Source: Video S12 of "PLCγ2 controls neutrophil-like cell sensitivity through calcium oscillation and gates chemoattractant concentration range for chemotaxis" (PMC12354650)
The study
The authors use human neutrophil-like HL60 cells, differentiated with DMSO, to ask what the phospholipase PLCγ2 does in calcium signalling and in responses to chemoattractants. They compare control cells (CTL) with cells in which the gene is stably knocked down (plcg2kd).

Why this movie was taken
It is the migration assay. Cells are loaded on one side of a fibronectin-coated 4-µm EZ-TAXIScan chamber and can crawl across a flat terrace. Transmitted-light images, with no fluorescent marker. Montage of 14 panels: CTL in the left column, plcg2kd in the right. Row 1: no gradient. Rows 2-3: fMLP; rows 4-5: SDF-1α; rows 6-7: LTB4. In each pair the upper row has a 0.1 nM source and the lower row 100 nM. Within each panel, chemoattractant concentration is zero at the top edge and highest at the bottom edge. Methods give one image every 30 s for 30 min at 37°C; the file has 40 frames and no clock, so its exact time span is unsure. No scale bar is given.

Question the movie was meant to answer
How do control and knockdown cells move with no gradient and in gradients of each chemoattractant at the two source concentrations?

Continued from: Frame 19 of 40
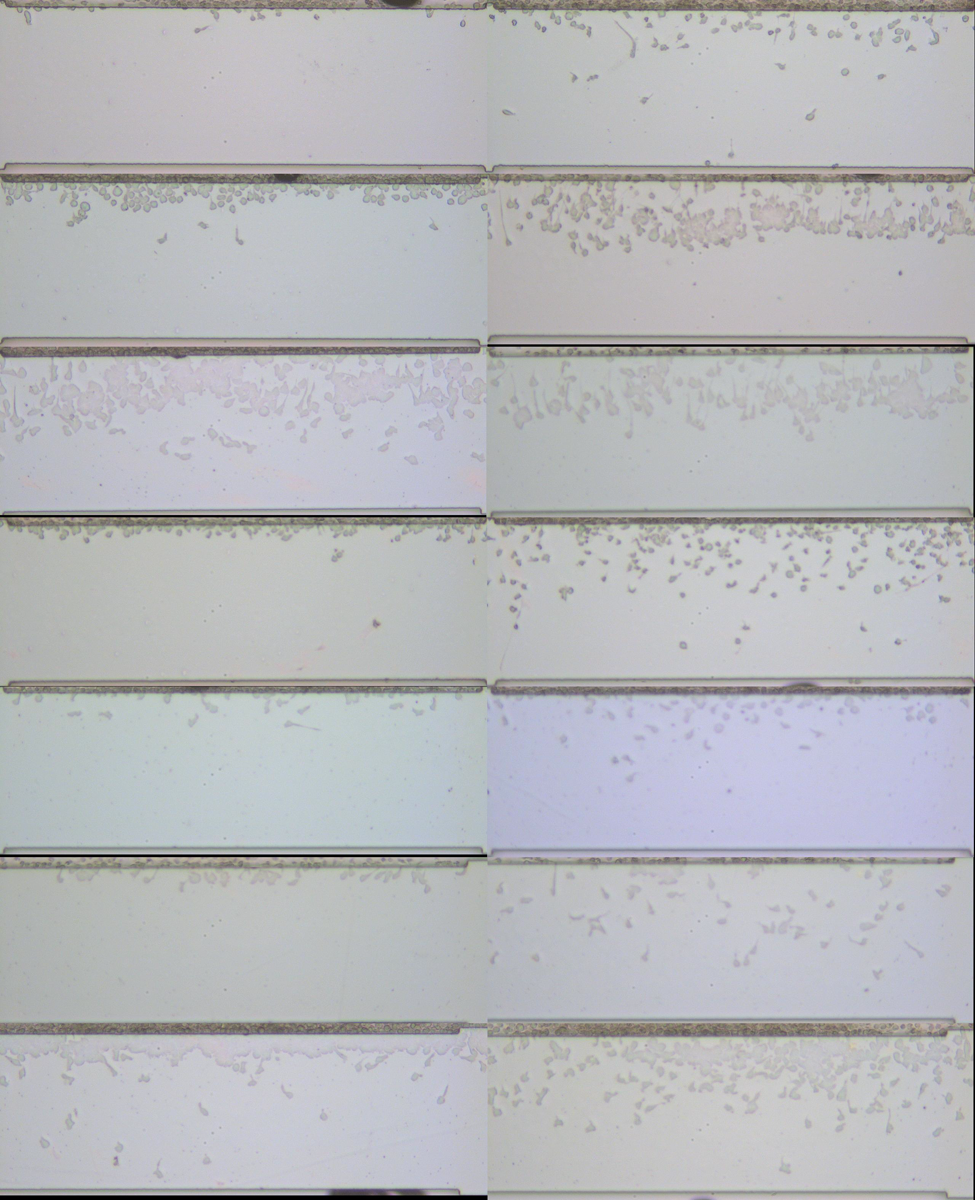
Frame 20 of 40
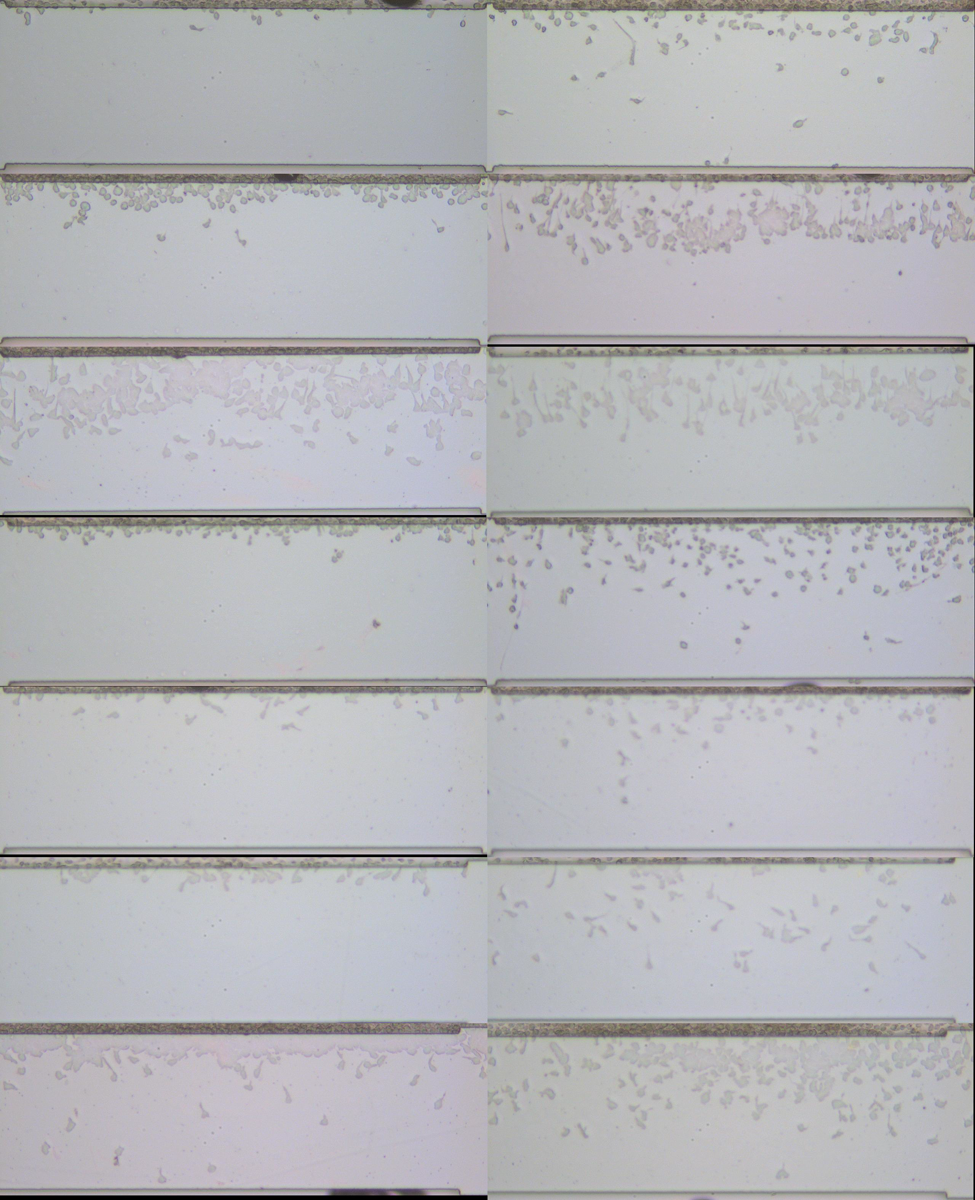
Rear release is the clearest event in this interval. In 100 nM SDF-1α, the control cell lying sideways pulls in most of its long tail and becomes a short, irregular body, yet it gains almost no ground toward the source. Its rear can therefore detach, probably through myosin II contraction and integrin release, so tail anchoring alone does not explain its poor progress; weak or competing fronts probably contribute.

Two leading PLCγ2-depleted cells at this dose move on by one and a half to two cell lengths, in a loose file and faster than their neighbours. The small round body ahead of them shifts farther with no visible polarity, which still fits passive drift.

Elsewhere, progress is small. The knockdown front in 0.1 nM fMLP edges forward, and LTB4 leaders at 100 nM take short steps in both genotypes, while controls in 0.1 nM LTB4 reshape at the edge. Without a gradient, one knockdown cell nears the far edge as another turns sideways, so reaching the source side does not by itself show chemotaxis.

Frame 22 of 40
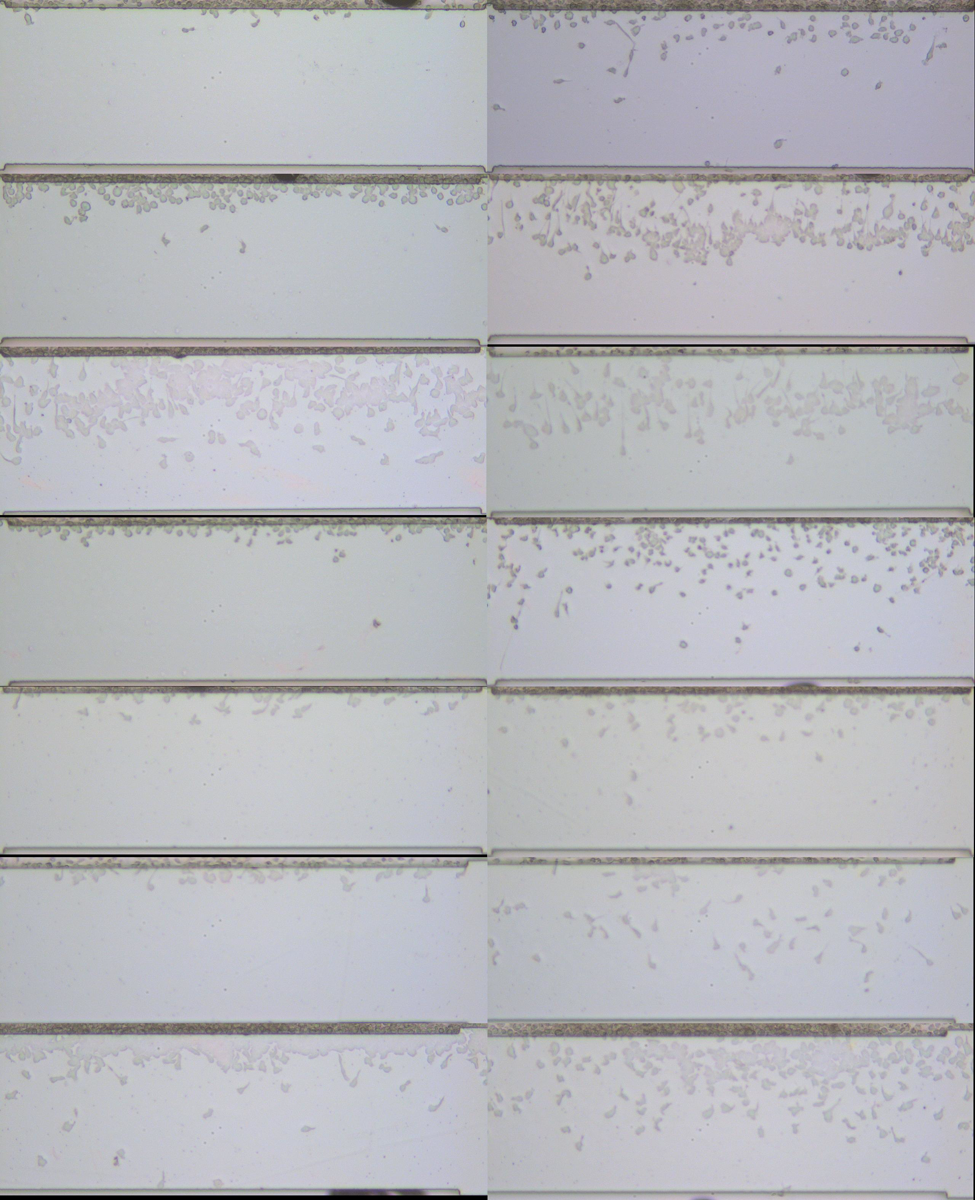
The cells are sorting by how well each converts shape change into travel. In 0.1 nM fMLP, the PLCγ2-depleted front edges toward the source and thins into smaller clusters, with one cell now clearly ahead and tailed cells following. In 100 nM fMLP, a knockdown cell also pulls free of its band, while neighbours stay stretched on long tails, so slow rear release probably still holds many back. In 100 nM LTB4, the first leaders reach the source boundary in both genotypes, so normal PLCγ2 levels are not needed to cross.

A control cell in 0.1 nM LTB4 inches forward on a thin tail, though most controls there still spread at the edge. In 100 nM SDF-1α, the control cell that shortened earlier now appears to slip sideways and back toward the edge, and the leading knockdown cells gain little, so guidance looks weak in both genotypes.

Two of the far knockdown cells in 0.1 nM SDF-1α shift in different directions, so not all are inert passengers. Without a gradient, the first outward knockdown crawler has left the terrace at the far boundary, and a second follows it outward as another moves sideways, still consistent with unguided motility.

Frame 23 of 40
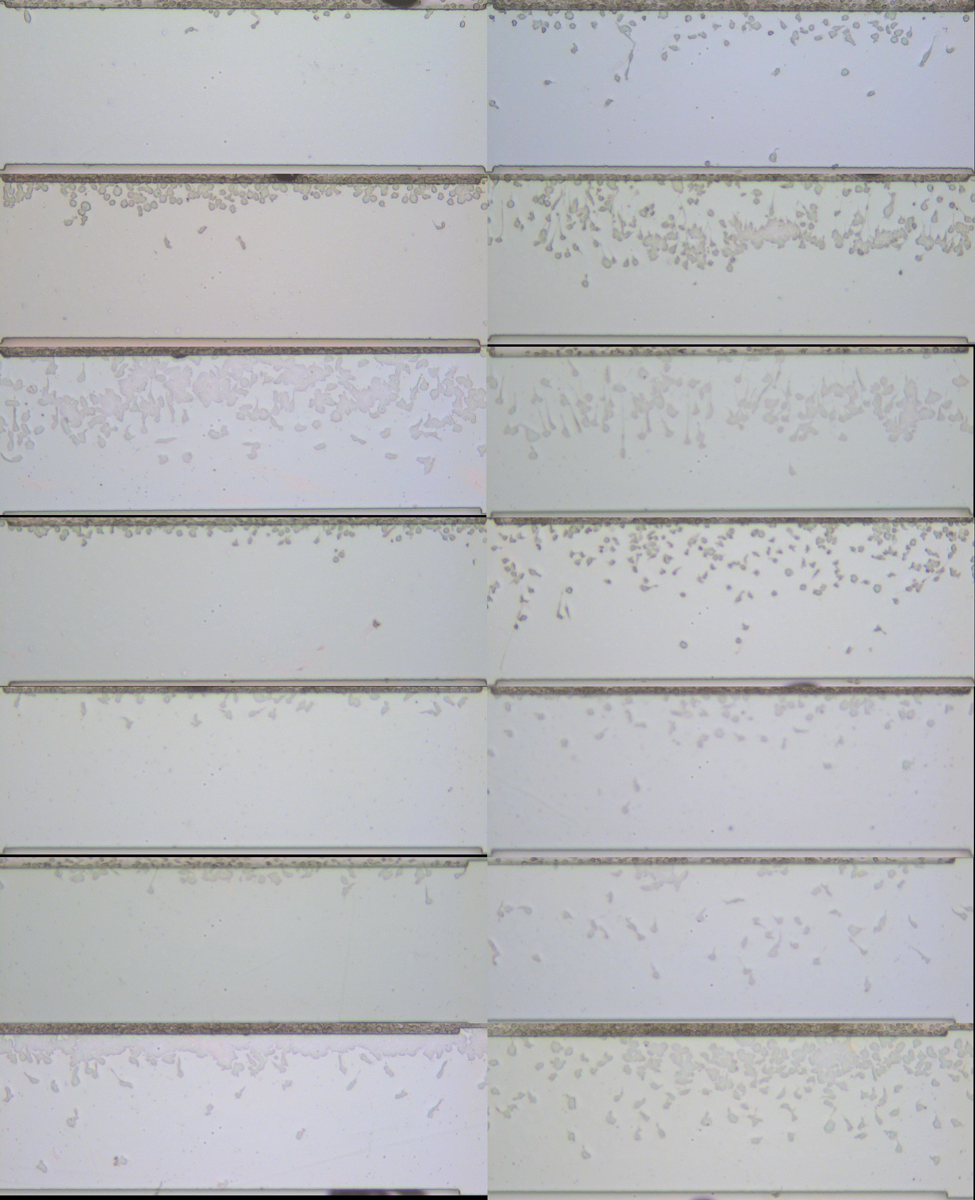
Rear release and rear anchoring are now both visible among control cells facing LTB4. At 0.1 nM, one cell inches away from the edge but stays tethered by a lengthening thin tail, while most neighbours only reshape against it. At 100 nM, some followers begin to separate from the flat margin, and an established leader steps forward. Control cells can therefore protrude at the low dose, but probably lack enough sustained front drive, or enough rear contraction, to break away often.

PLCγ2-depleted leaders make small forward steps at both LTB4 doses, so their polarity is still producing travel. In 0.1 nM fMLP, the lead knockdown cell moves ahead of its band. Control cells in 100 nM SDF-1α mostly change shape, with only slight advances.

The second ungraded knockdown crawler gains about another cell length, reaching the far edge, while another moves mainly sideways. Some forward travel in knockdown panels may thus reflect basal motility.

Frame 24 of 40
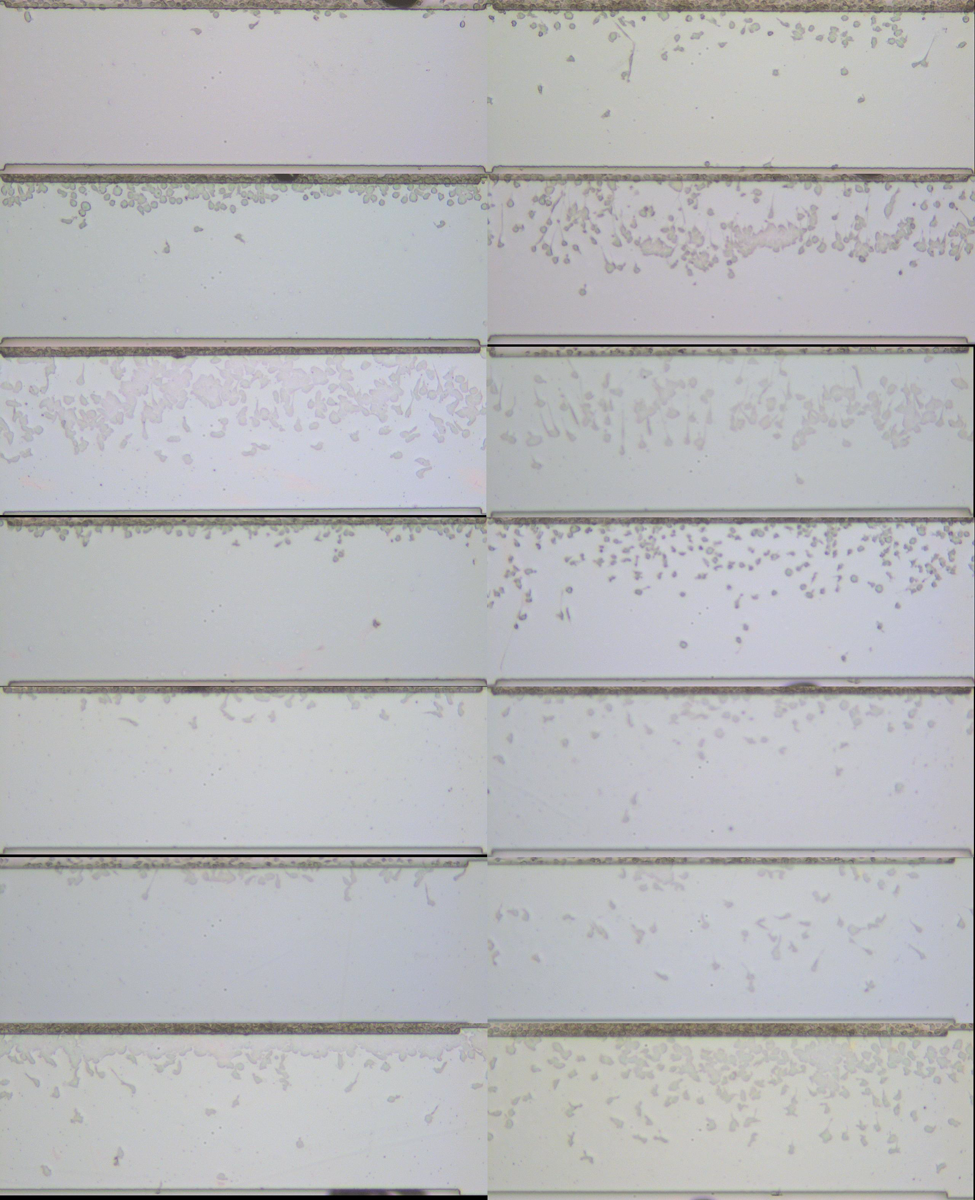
Control cells facing 0.1 nM LTB4 are pulling their fronts away from the loading edge faster than their rears let go. The tethered cell moves forward again but stays joined by a longer, very thin tail. A second tailed cell inches ahead, and a neighbour stretches outward without clearly detaching. At least some controls can therefore make a persistent front at this dose, which adds weight to incomplete rear release, probably adhesions outlasting myosin II contraction, as one limit on their entry.

In 100 nM LTB4, more control followers loosen from the flat margin, and one extends a long tail as its body moves on. Controls in 100 nM SDF-1α behave differently: one elongates nearly across the gradient with almost no advance, so they polarize but steer poorly.

Among PLCγ2-depleted cells, the leading cells in fMLP take small steps, and LTB4 leaders change little. The second ungraded crawler is now at the far boundary and others shift slightly, so basal motility remains a plausible contributor.

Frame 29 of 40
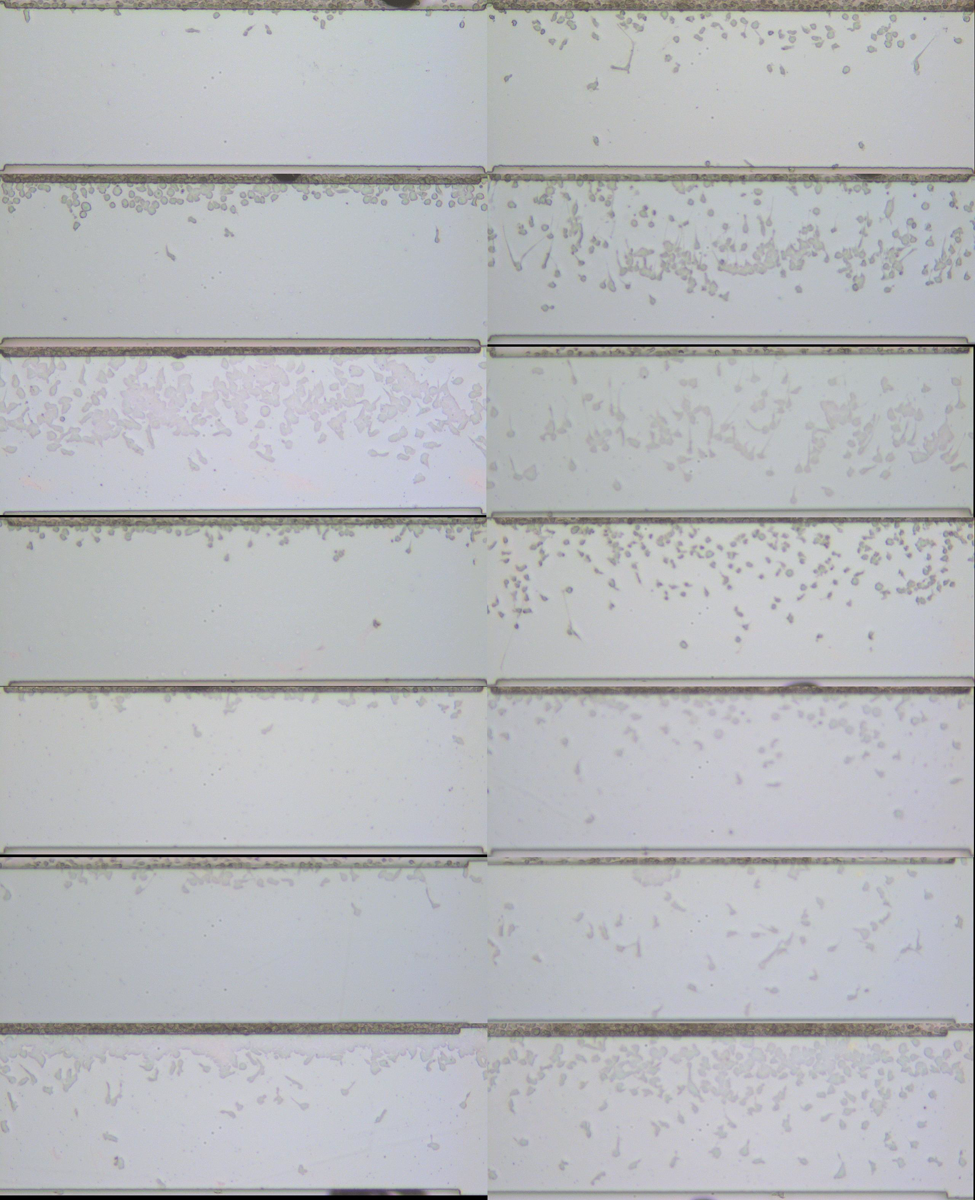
Low-dose LTB4 now shows that a control cell's escape depends on both front persistence and rear release. One cell sheds its link to the loading edge and moves clear. A tailed neighbour no longer extends from the edge, probably having pulled back, and the long-tethered cell gains almost nothing. Tail anchoring is therefore only part of the limit; fronts also seem to collapse. Similarly, in 100 nM SDF-1α a control cell that had stretched across the gradient returns to the edge, although other controls there step forward.

PLCγ2-depleted cells convert polarity into travel more often. In 100 nM fMLP, many long tails shorten and cells scatter forward, carrying the leaders past the slow-moving control leaders; their earlier lag thus looks partly like delayed rear release, probably by myosin II. The 0.1 nM fMLP front advances and fragments, and some 0.1 nM LTB4 leaders near the source. Ungraded knockdown cells also move outward, and a few elongated ungraded controls now come free of their edge, so basal motility exists in both genotypes and may account for part of this.

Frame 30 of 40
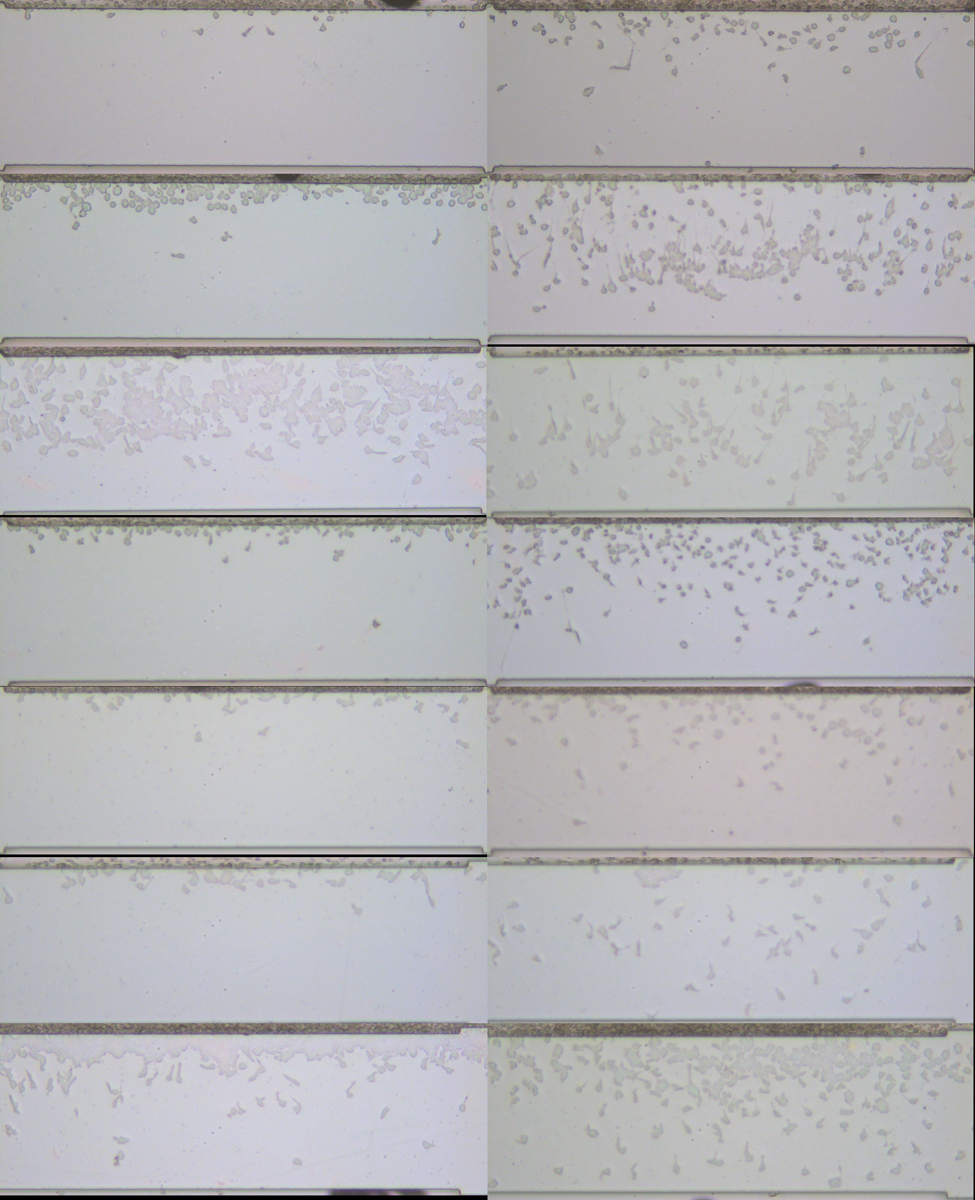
Front collapse on an anchored rear is clearest in the long-tethered control cell in 0.1 nM LTB4. Its broad leading end narrows while the stalk behind thickens, so cell body appears to flow back toward the loading edge with no forward gain. Rac-driven actin at the front has probably weakened while rear adhesions still hold, which strengthens the case that both steps limit entry. The control cell that freed itself earlier also mostly reshapes in place, so detachment alone does not sustain travel.

In 100 nM LTB4, more control followers elongate into finger-like shapes along the flat margin, extending recruitment behind leaders that advance little. Two control cells facing 100 nM SDF-1α inch forward while another reorients across the gradient.

PLCγ2-depleted leaders in 100 nM fMLP gain only a fraction of a cell length, and the 0.1 nM band changes little. Several outlying ungraded knockdown cells also shift outward, by similar amounts, so basal motility could still account for such small steps.

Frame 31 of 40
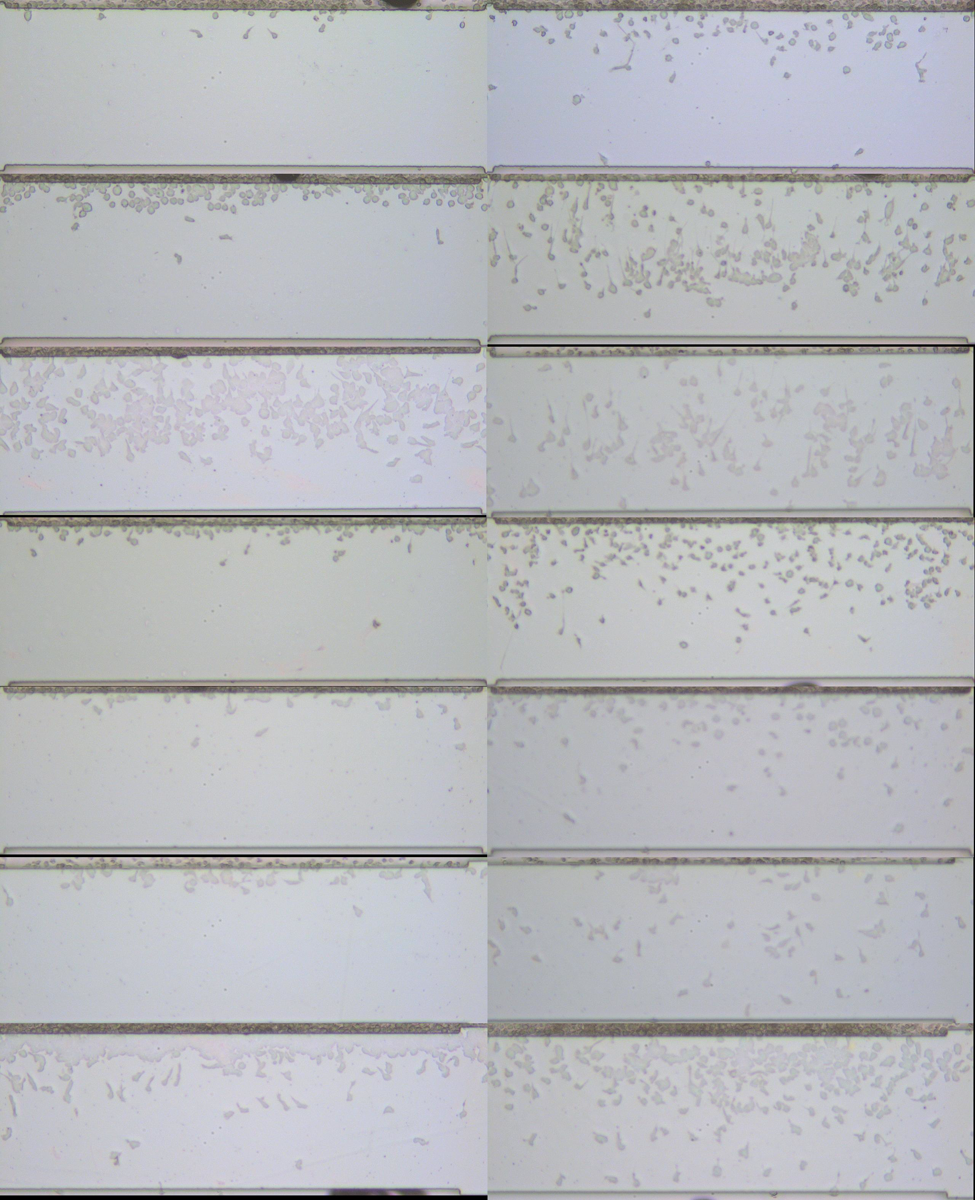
PLCγ2-depleted cells are still turning protrusion into travel in fMLP, with tails stretched but not stopping them. At 0.1 nM, the leaders step toward the source by up to about a cell length, except one that moves mainly sideways, and a few cells work loose at the front of the clustered band. At 100 nM, a lead cell nears the source boundary and another moves on with its tail stretched behind, while the foremost controls barely advance. Slow rear release therefore hinders these knockdown cells without halting them.

Without a gradient, a long knockdown cell pulls in its extended tail and becomes compact, while another gets nearer the far boundary. Rear contraction, probably by myosin II, thus works without ligand and without normal PLCγ2 levels.

In 0.1 nM LTB4, the tethered control cell shortens further toward the loading edge, supporting front collapse on a rear that still holds. The freed control cell hardly moves, and SDF-1α controls take only small steps.

